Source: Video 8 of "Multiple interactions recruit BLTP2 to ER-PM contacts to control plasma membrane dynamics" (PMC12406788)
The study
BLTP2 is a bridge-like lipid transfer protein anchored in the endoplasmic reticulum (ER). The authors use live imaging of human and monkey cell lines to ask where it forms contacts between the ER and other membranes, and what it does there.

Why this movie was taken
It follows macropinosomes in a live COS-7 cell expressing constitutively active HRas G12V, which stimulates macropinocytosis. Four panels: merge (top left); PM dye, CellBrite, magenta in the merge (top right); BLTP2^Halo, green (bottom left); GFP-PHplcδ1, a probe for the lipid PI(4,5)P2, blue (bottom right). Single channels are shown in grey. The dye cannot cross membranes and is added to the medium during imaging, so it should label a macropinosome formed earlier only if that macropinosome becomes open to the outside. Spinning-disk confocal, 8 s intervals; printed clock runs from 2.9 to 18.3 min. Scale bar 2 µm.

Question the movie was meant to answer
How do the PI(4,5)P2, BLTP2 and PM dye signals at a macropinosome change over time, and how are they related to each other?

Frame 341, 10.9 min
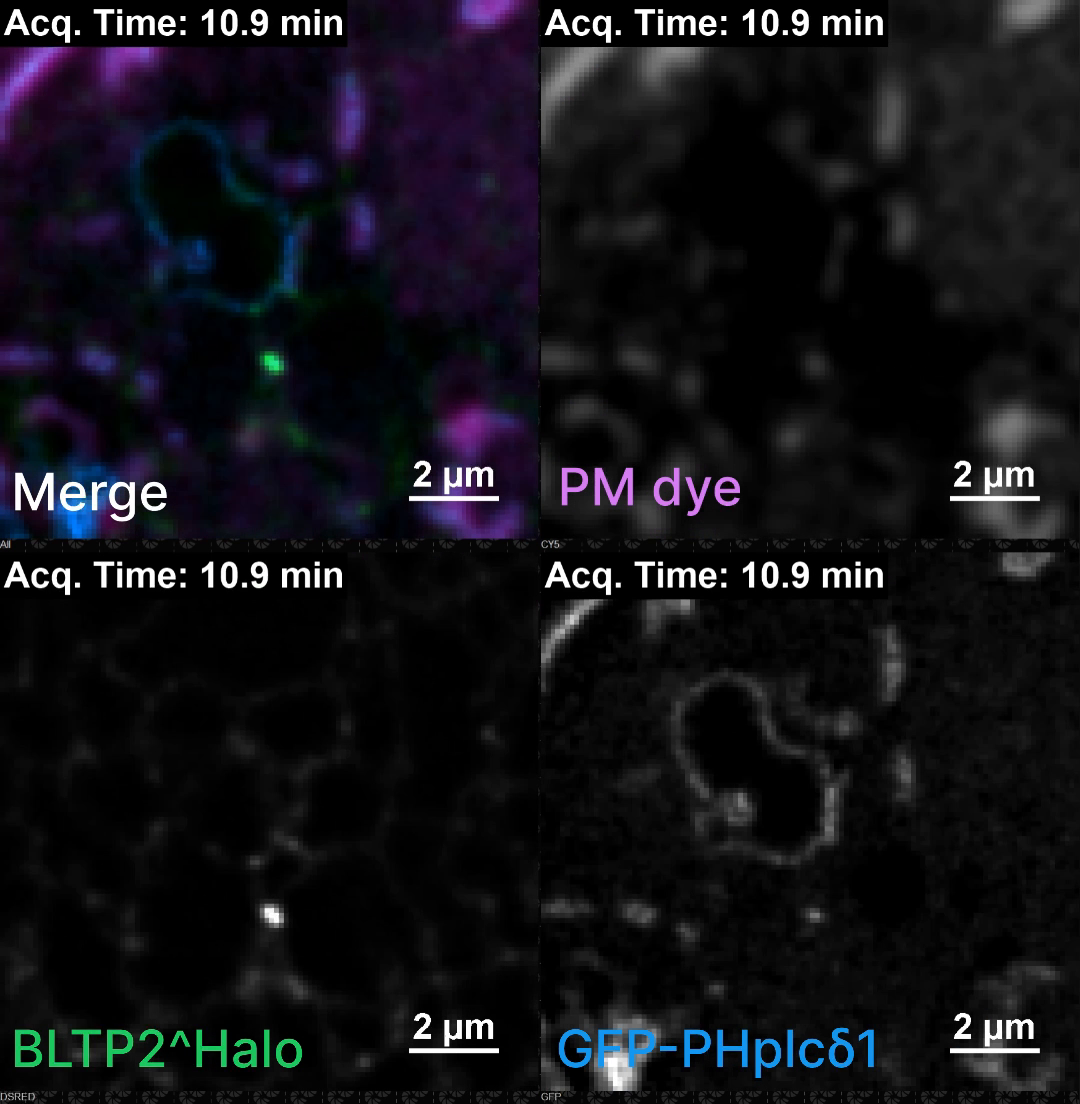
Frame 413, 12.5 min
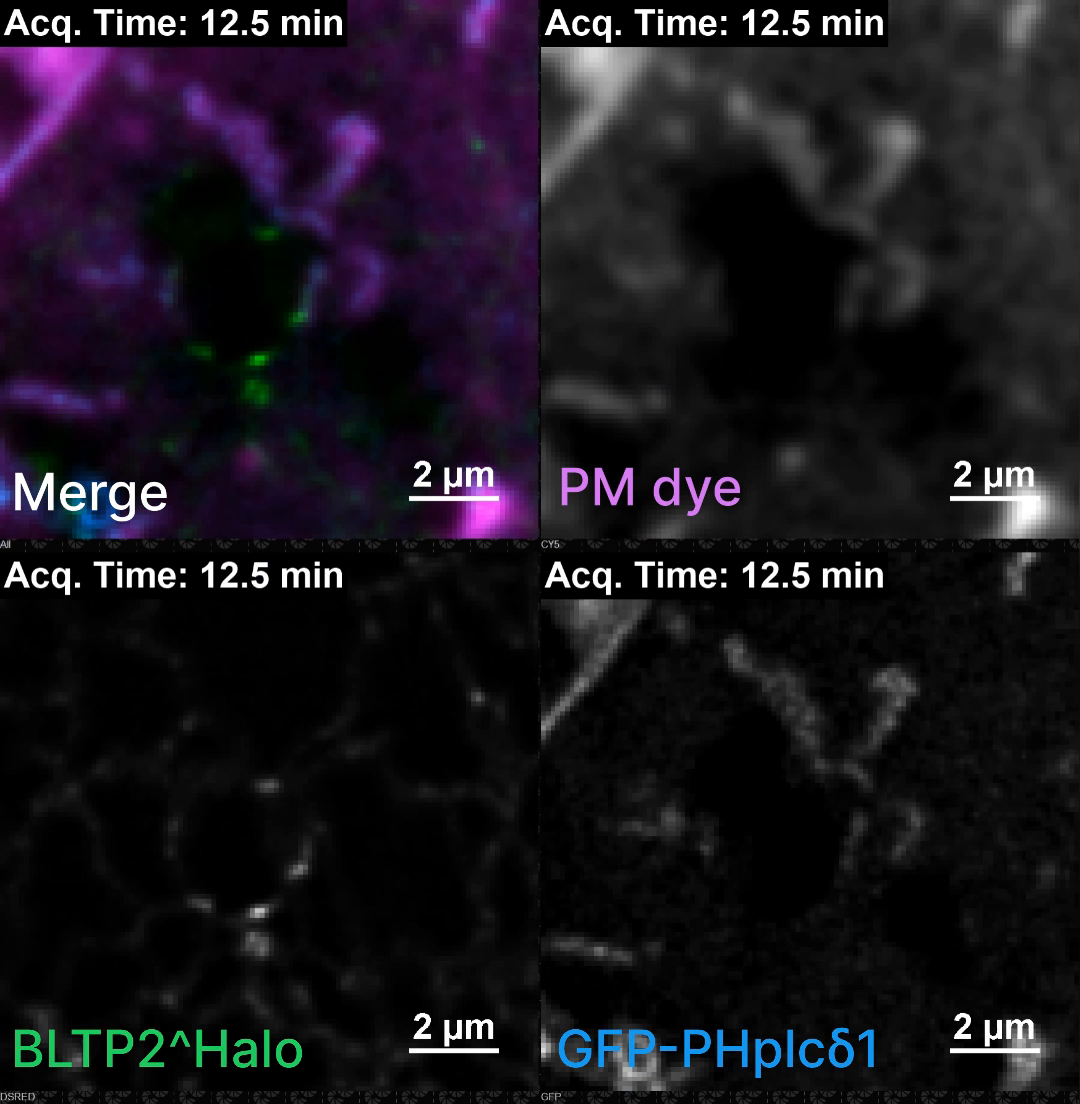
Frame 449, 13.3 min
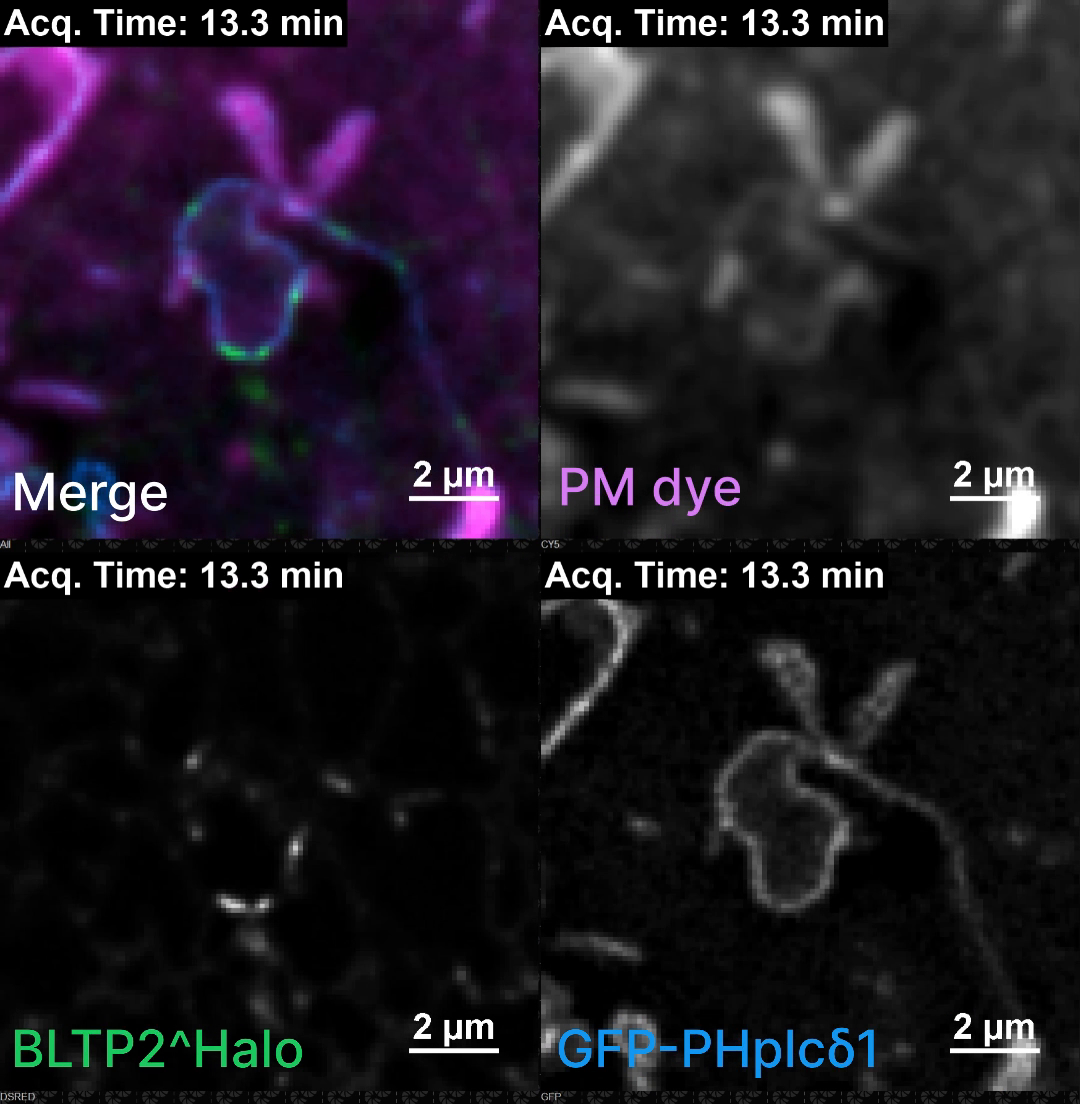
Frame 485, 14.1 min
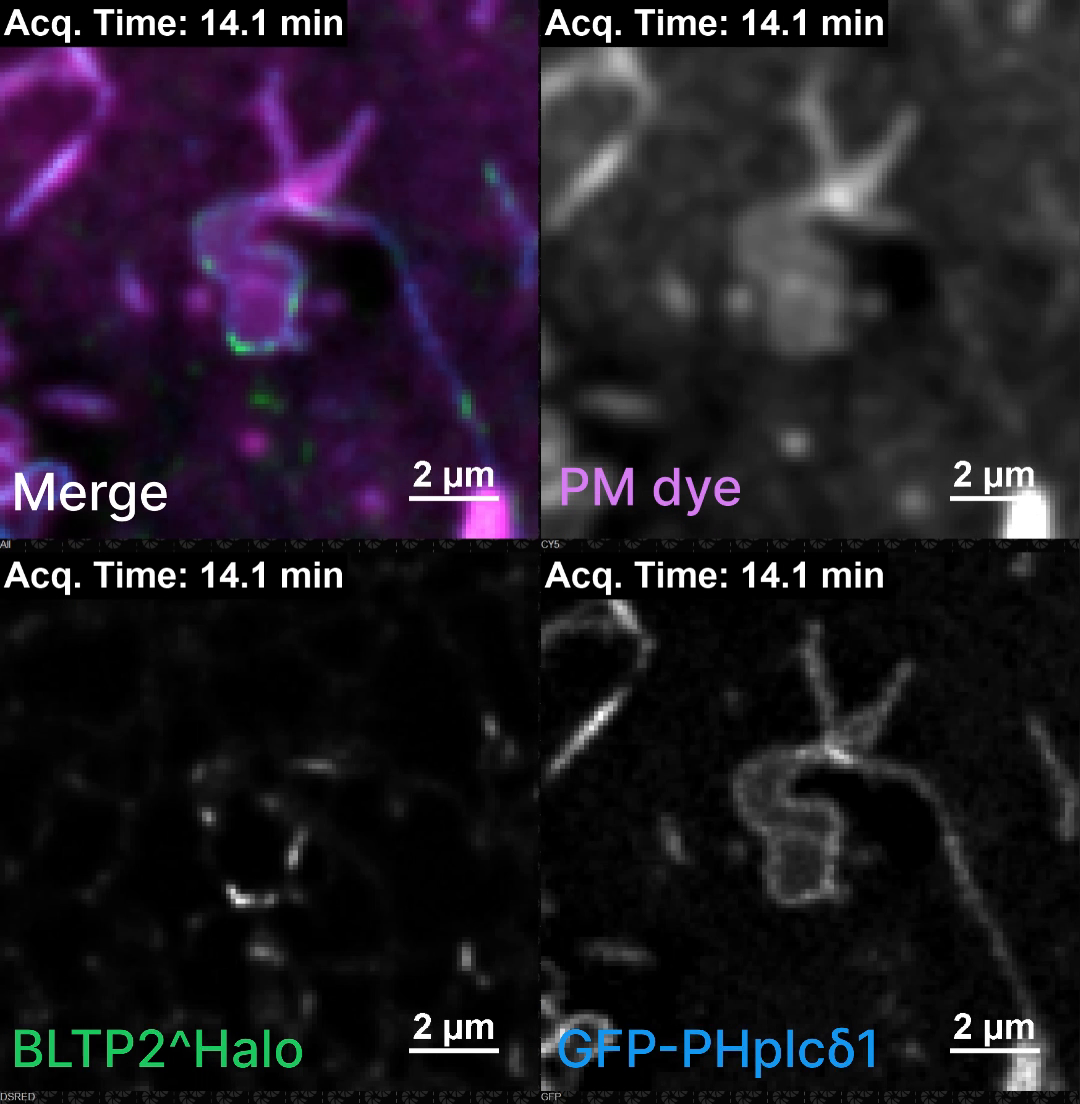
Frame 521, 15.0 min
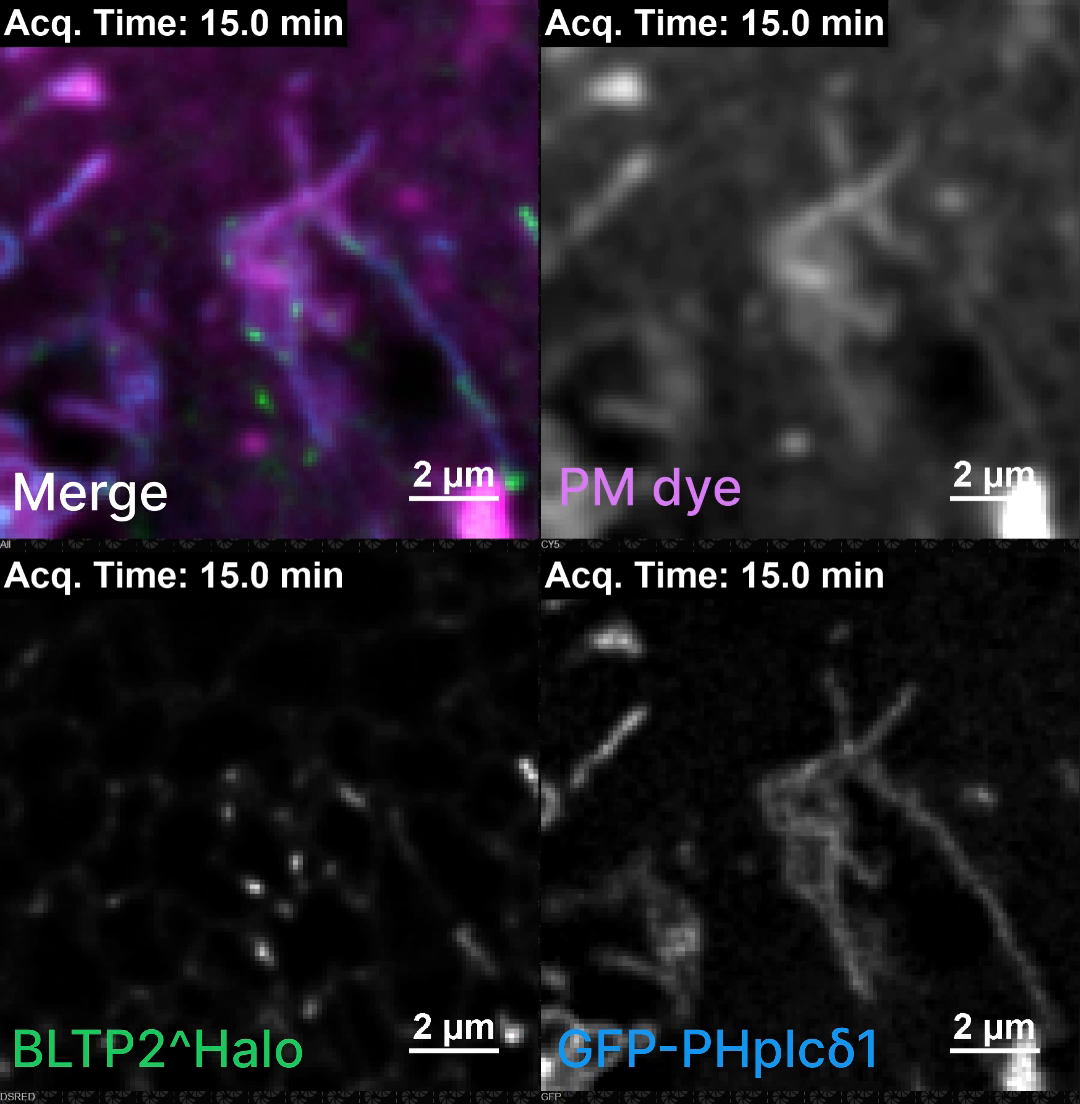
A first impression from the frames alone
PI(4,5)P2 returns around the whole rim, and the lumen loses its dark contrast, before strong dye labelling. Frames: at 12.5 min the compartment is a dark hole without a probe rim. At 13.0 min PHplcδ1 outlines nearly the whole circumference with no obvious gradient from one site and the lumen is already hazy, while dye is at most faint. Dye is strong only at 13.5-13.8 min. Inference: a narrow pore passes cytosolic-leaflet lipid before dye, a hemifused state shares only the cytosolic leaflet, or PI(4,5)P2 is made locally before fusion. Hemifusion is notable because it predicts PI(4,5)P2 entry without outer-leaflet dye. The early haze suggests flattening before wide opening, though out-of-focus membrane may contribute.

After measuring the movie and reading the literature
Inner-face lipid marker returns before surface dye
In the one event that could be timed, a lipid marker on the cytosol-facing side of a swallowed droplet rejoining the cell surface returned around the whole rim roughly 10-17 seconds before a dye added outside the cell reached half its final level there; why is untested.

This rests on one vacuole in one cell, and the tests that would reveal the cause (a soluble lumen tracer, faster 3D frames, a second leaflet marker) cannot be run on these data.

A macropinosome rejoining the plasma membrane should regain PI(4,5)P2 on its cytosolic face and gain an external dye on its lumenal face. The paper says the two coincide. At the rim of this vacuole they do not quite. The vacuole is black in both channels until 12.7 min. At 12.9 min (f427) a faint complete PHplcδ1 rim appears over a black lumen; at 13.0 min (f433) it reaches 83% of its final brightness. Rim dye is then at 32% and reaches 94% only at 13.5 min. Half-times differ by 1.5 images at the lower rim, and by 0.9-1.75 images (about 9-17 s) across regions, backgrounds and blur matching. Neighbouring membrane folds show no such offset in 32 of 38 images. The first reader's order holds, with PHplcδ1 returning one image earlier than stated.

The lumen also loses contrast at f433. PHplcδ1 there exceeds the cytosol, 11 against 3, so the haze is inferred to be labelled membrane just out of plane, and the section shrinks 17% in that step, consistent with flattening. Against the lag, lumen haze rises almost together in the two channels (0.4 image), though its start is clipped, and lumen dye at f433 merely matches outside haze. Dye may therefore reach the out-of-plane membrane with little delay.

A rim without gradient does not choose a mechanism (inference). PH entry without dye is the signature of hemifusion in chromaffin cells, but there the dye is soluble and fills the lumen. Here it must enter membrane, was still loading, and builds up over minutes on open knockout vacuoles. A small opening with slow outer-leaflet labelling is the simplest account; an imaging effect is second. Local synthesis is not excluded: one group of PH-positive knockout vacuoles stayed dye-free to the end of Video 9, and the authors mark one transient return 'Kiss and Run?'.

Video 7 repeats the abrupt whole-rim return but has no dye. Figure 7F prints the PH-positive, dye-negative moment of this same event without comment. What is left as new is small: in this event 'coincided' means PI(4,5)P2 first at the rim, dye some 10-17 s later, cause unknown.

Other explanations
1. Detection or imaging effect (smoothed dye channel, black clipping, flattening that turns faint rim dye into a bright footprint). About 0.22. For: near-synchronous lumen haze, clipping, lag as short as 0.9 image. Against: survives blur matching and normalisation; other PM structures show no channel offset in 32 of 38 images.

2. Hemifusion for about 10-17 s before pore opening. About 0.09. For: cytosolic-leaflet marker without outer dye is its accepted signature. Against: some rim dye at f427-433, near-synchronous lumen dye, section already shrinking, no lumen tracer.

3. Local PI(4,5)P2 synthesis before fusion. About 0.09. For: uniform rim; in the BLTP2-KO movie an upper PH-positive vacuole group stays dye-free to the end, about 50 min; Fig. S5F labels a transient return 'Kiss and Run?'. PH-positive therefore does not prove open. Against: speed, contact with the PM, dye entry soon after.

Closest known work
PMC10761761 (opened at passages), nearest: review of chromaffin-cell STED work where PLCδ PH labels the PM cytosolic leaflet and bath dye reports the pore; PH entry without dye is read as hemi-fusion, followed by hemi-to-full fusion. Same: probe logic and order. Differs: small secretory vesicles and a soluble dye that reports the pore directly. Left as new: the order and its size in one recycling macropinosome, with a membrane dye that cannot separate hemifusion from slow labelling.

PMC9444071 (opened at passages): same assay; PH-only Ω-profiles impermeable to dye.

PMC12406788 (source, opened): same event, treated as coincident.

PMC10501449 (opened, one reference-list passage only; abstract): fusion pores of large secretory vesicles expand, stabilise and constrict; makes a lasting pore plausible.

PMC439782 (abstract only): lysosome exocytosis with pores under 30 nm and membrane proteins that do not diffuse into the PM.

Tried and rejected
- Repeated frames: collapsed to 94 distinct images.
- Channel misregistration: 4 px or less.
- Blur difference: sigma 0-13 px, lag remains.
- Whole-image offset between channels: excluded by the moving-fold control, 32 of 38 at zero offset; sub-interval sequential capture cannot be excluded.
- Lumen-haze subtraction: gives no usable dye half-time.
- Neck-to-far-side gradient: none, but not diagnostic at this frame rate (inference).
- Tubule as an independent test: noisy, probably joined to the vacuole.
- Video 7 as a replicate of the lag: no dye channel.

